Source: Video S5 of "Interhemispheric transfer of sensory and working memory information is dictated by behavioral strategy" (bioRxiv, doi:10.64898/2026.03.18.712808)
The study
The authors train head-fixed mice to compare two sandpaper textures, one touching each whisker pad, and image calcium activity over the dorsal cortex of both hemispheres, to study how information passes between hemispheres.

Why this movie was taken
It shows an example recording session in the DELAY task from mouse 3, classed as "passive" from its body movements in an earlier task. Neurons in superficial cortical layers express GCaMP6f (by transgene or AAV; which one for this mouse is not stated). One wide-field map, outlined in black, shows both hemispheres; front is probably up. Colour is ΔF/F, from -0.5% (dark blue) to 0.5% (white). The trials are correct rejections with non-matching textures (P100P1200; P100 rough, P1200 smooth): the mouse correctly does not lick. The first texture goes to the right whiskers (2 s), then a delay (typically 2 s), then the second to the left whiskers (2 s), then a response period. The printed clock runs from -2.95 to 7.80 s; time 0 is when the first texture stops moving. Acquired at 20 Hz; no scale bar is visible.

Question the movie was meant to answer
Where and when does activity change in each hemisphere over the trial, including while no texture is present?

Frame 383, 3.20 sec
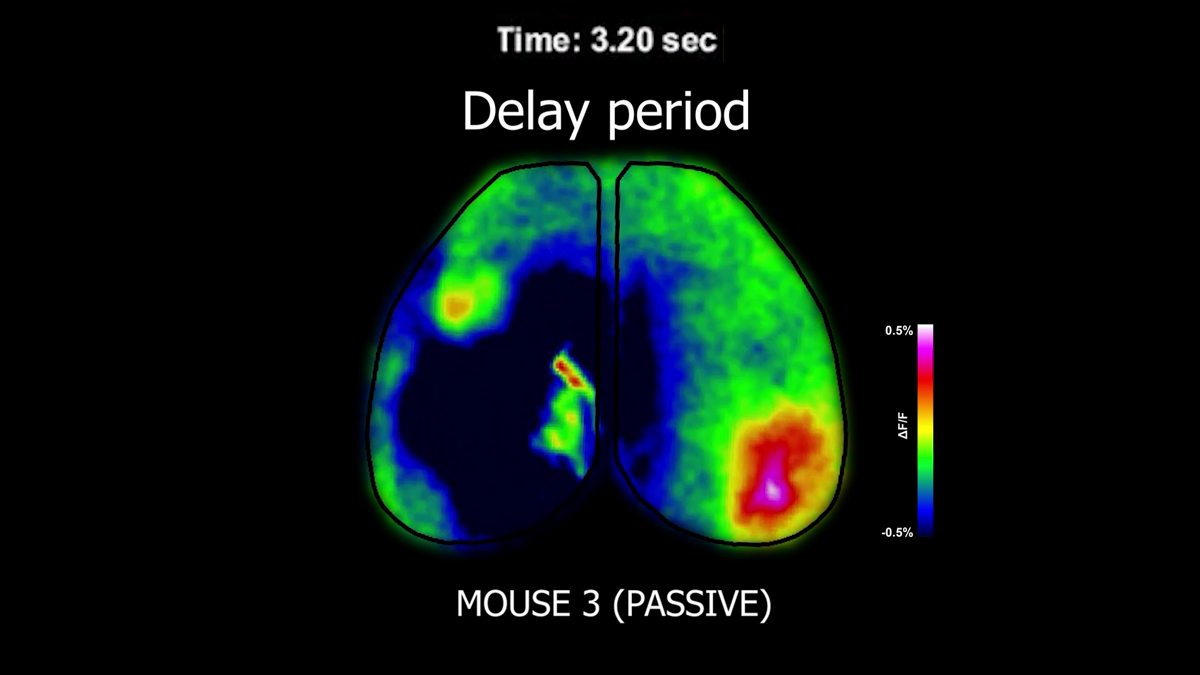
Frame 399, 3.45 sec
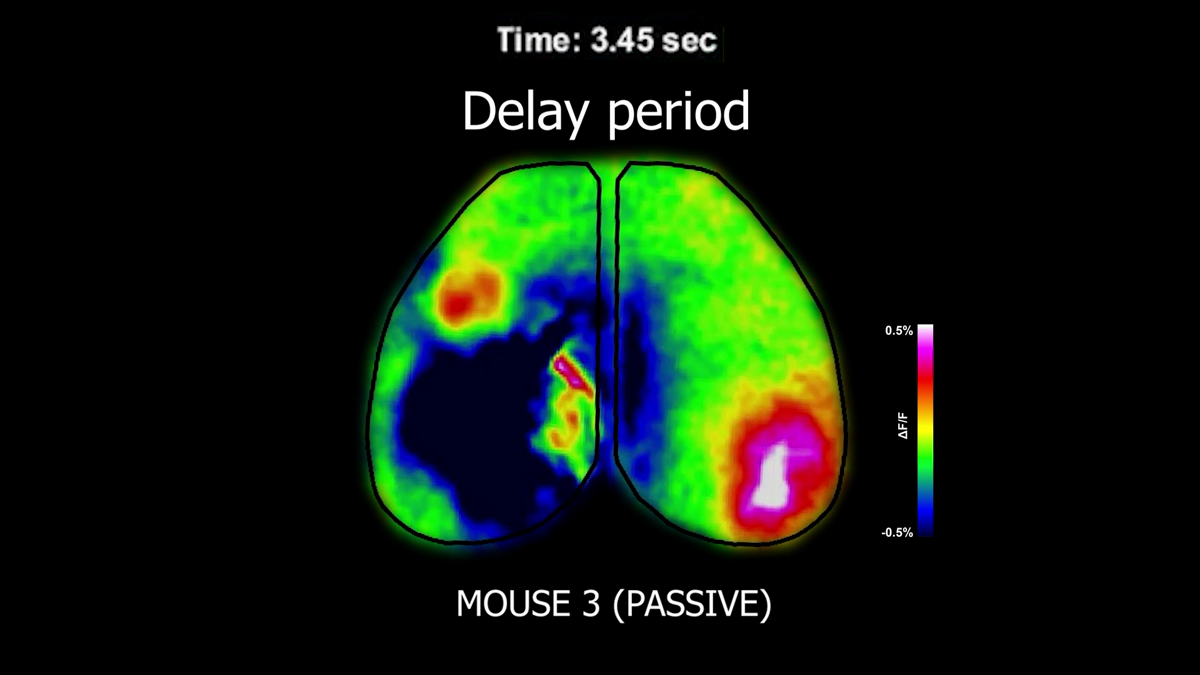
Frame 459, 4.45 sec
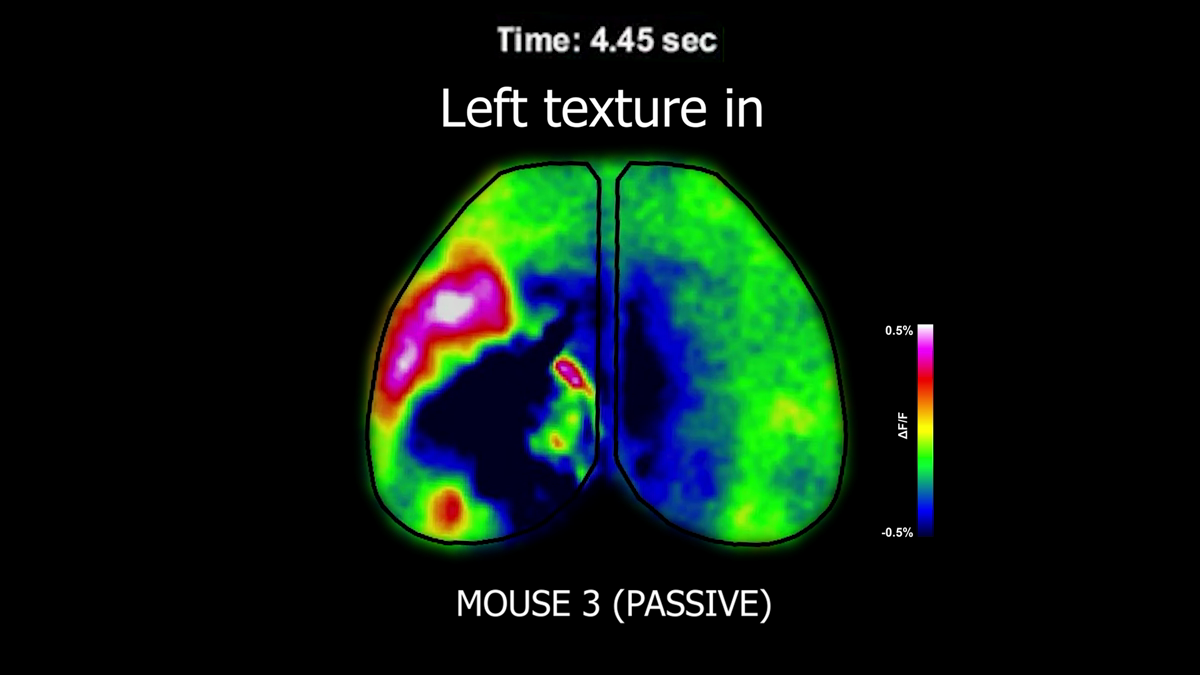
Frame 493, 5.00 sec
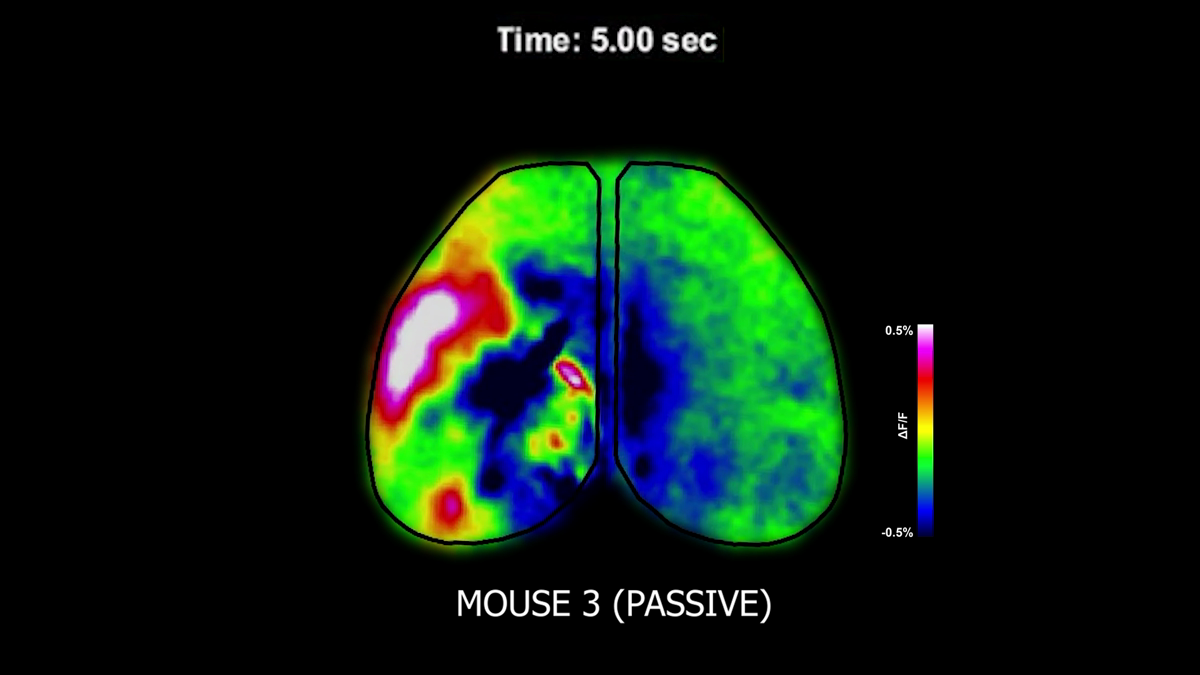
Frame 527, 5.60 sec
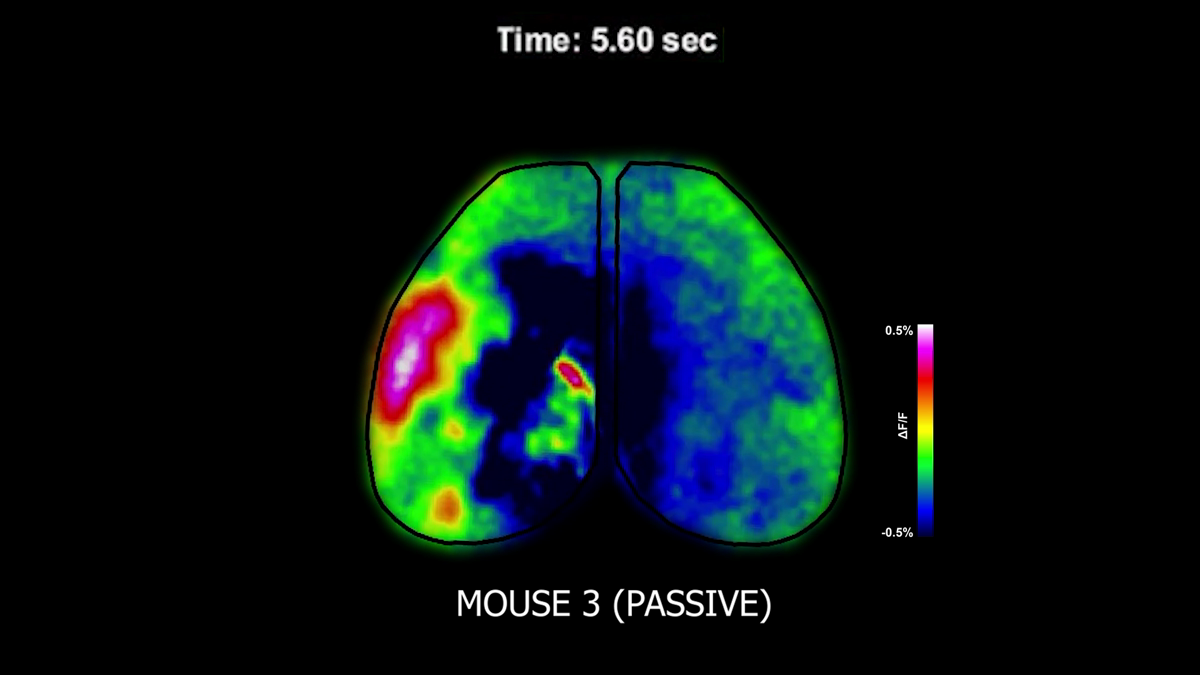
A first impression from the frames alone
Right response collapses as the left texture arrives, while the hemisphere on the touched side takes over. Frames: right cortex is at the ceiling at 4.00 s, near 0.1% at 4.30 s and below baseline soon after. Left frontal and lateral cortex climbs to the ceiling over the same interval and stays there until about 5.40 s. For the first texture, the left focus peaked at the stop and was still about 0.4% at 0.60 s. Established: whisker input is mainly crossed, so the right side should dominate here. Inference: the push-pull timing could reflect interhemispheric inhibition, routing of the comparison back to the hemisphere that encoded the first texture, or a lateralised motor or no-lick programme. Unequal whisker contact is also possible.

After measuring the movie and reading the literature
Right cortex quiets while same-side left cortex rises
In one averaged movie from one mouse, the right half of the cortex goes quiet within a third of a second around the labelled arrival of a texture at the left whiskers, while the left half, on the touched side, becomes strongly active for over a second; the paper's supplement plots this without discussing it, and the cause is untested.

What cannot be tested comes first: there is no whisker film, no reversed texture order, no left-only touch, no single trials and no texture-stop record for this session. The finding rests on one event in one averaged movie.

That event is real. The right mid-posterior focus is at the display ceiling at 4.00-4.05 s and near 0.05% at 4.30 s, the steepest fall in its trace. Right-hand area above 0.2% goes from 19.1% to none, while the left rises from 7.2% to 13.8% by 5.0 s. Frontal cortex shifts only 0.10-0.15%, so this is not a brightness change.

The cause is open. Right P around the second texture follows the course of left P around the first, 4.5 s later (r = 0.92), which suits an approach or anticipation response that simply ends. The left barrel/S2 patch becomes strong only after the right has fallen, which speaks against inhibition from it, although the left anterior focus rises early enough. Against a simple mirror, barrel cortex fits a different lag, 3.5-3.75 s, and is inverted at 5.0 s.

I first thought that the printed labels ran late, because the textures stop about 5.0 s apart in 6 of 6 trials of the body-camera film at an inferred frame rate. That film is of an unnamed passive mouse, and Fig. S9 prints the second stop at 4 s, with mouse 3's decoding peaking just after it. I drop that claim. The idea that the left patch answers both stops is also weak: it repeats best at 4.75-5.0 s, not 4.0 s, its clip times depend on the region chosen, and it rises at other times too.

Repetition is poor. The other imaging movie, an active mouse, shows a joint fall (0 of 1). In print, Fig. S5d shows left barrel cortex highest and right areas below zero in texture 2, absent in separate 405 nm sessions; mouse 3's averages show a left bump and right fall, but mouse 2's right areas peak near 4 s.

The text says that activity converges on right barrel cortex, matching the movie only near 4.0 s. So the curve is in print and undiscussed. Movement, whisking, unequal contact, same-side touch and comparison remain possible. The nearest paper opened, PMC7616379, already reports same-side whisker coding in barrel cortex. Reversing the order, with both whisker pads filmed and signals aligned to the second stop, would decide.

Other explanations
1. Interhemispheric inhibition, left onto right (about 10%). For: opposite signs at 4.1-4.4 s; the left anterior focus rises early enough (0.4 at 4.07 s). Against: left BC/S2 is too late; no whole-movie anticorrelation; joint fall in Video S6. Correlation cannot test it.
2. Lateralised movement, whisking or posture as main cause of the left rise (about 20%). For: the anterior focus lies near S1 forelimb (Fig. 3a); the left lateral focus also rises in the response period; face motion in Video S3 rises around the left texture in several trials. Against: mouse 3 CR movement looks low at 4-6 s (Fig. S2b), though whiskers were not measured.
3. Comparison routed back to the left (about 8%). No test of information is possible in this movie; the published BC weights (Figs 8, S9) do not single out left BC in mouse 3.
4. Poor left contact or weaker right response as main cause (about 12%). For: right BC nearly flat after 4 s on CR in mice 1 and 3. Against: right P reaches the ceiling; right areas of mouse 2 peak near 4 s.
5. Haemodynamics/display: separate 405 nm sessions lack the pattern (Fig. S5d), but this is not a same-trial correction. Clipping limits amplitudes.

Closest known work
Nearest opened: PMC7616379 (passages), mice comparing left and right whisker deflections; sparse layer 2/3 coding of contralateral and ipsilateral input. Same: bilateral whisker comparison, ipsilateral coding in barrel cortex. Differs: simultaneous single-whisker deflection, two-photon imaging of barrel cortex. Left as new: only the timed opposite change across hemispheres in a sequential task, which the source paper itself plots.
PMC8285666 (search abstract only): whisker-cued delayed licking, suppression of orofacial cortex with activation of another region; not a left-right exchange.
PMC7142160 (search abstract only): texture discrimination, association cortex suppressed between cue and touch; no comparison of two textures is mentioned in the abstract seen.
Seven searches (37 and none beyond; six in fact) found no sequential bilateral whisker task with same-side dominance; open papers only.

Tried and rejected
Withdrawn after checking: that the printed labels run about 1 s late (Fig. S9a) and that the left lateral patch is shown to be locked to both stops.
Whole-field brightness shift: only 0.10-0.15% in frontal fields. Splice: none seen; duplicates fit 20 Hz data in a faster file. General left-right see-saw: absent. One left-to-right lag for all areas: fails, P 4.5 s, BC 3.5-3.75 s. Left P matching itself at 4-5 s: r -0.77 to -0.15, no repeat. Video S3 paw peaks come from the texture crossing the region.

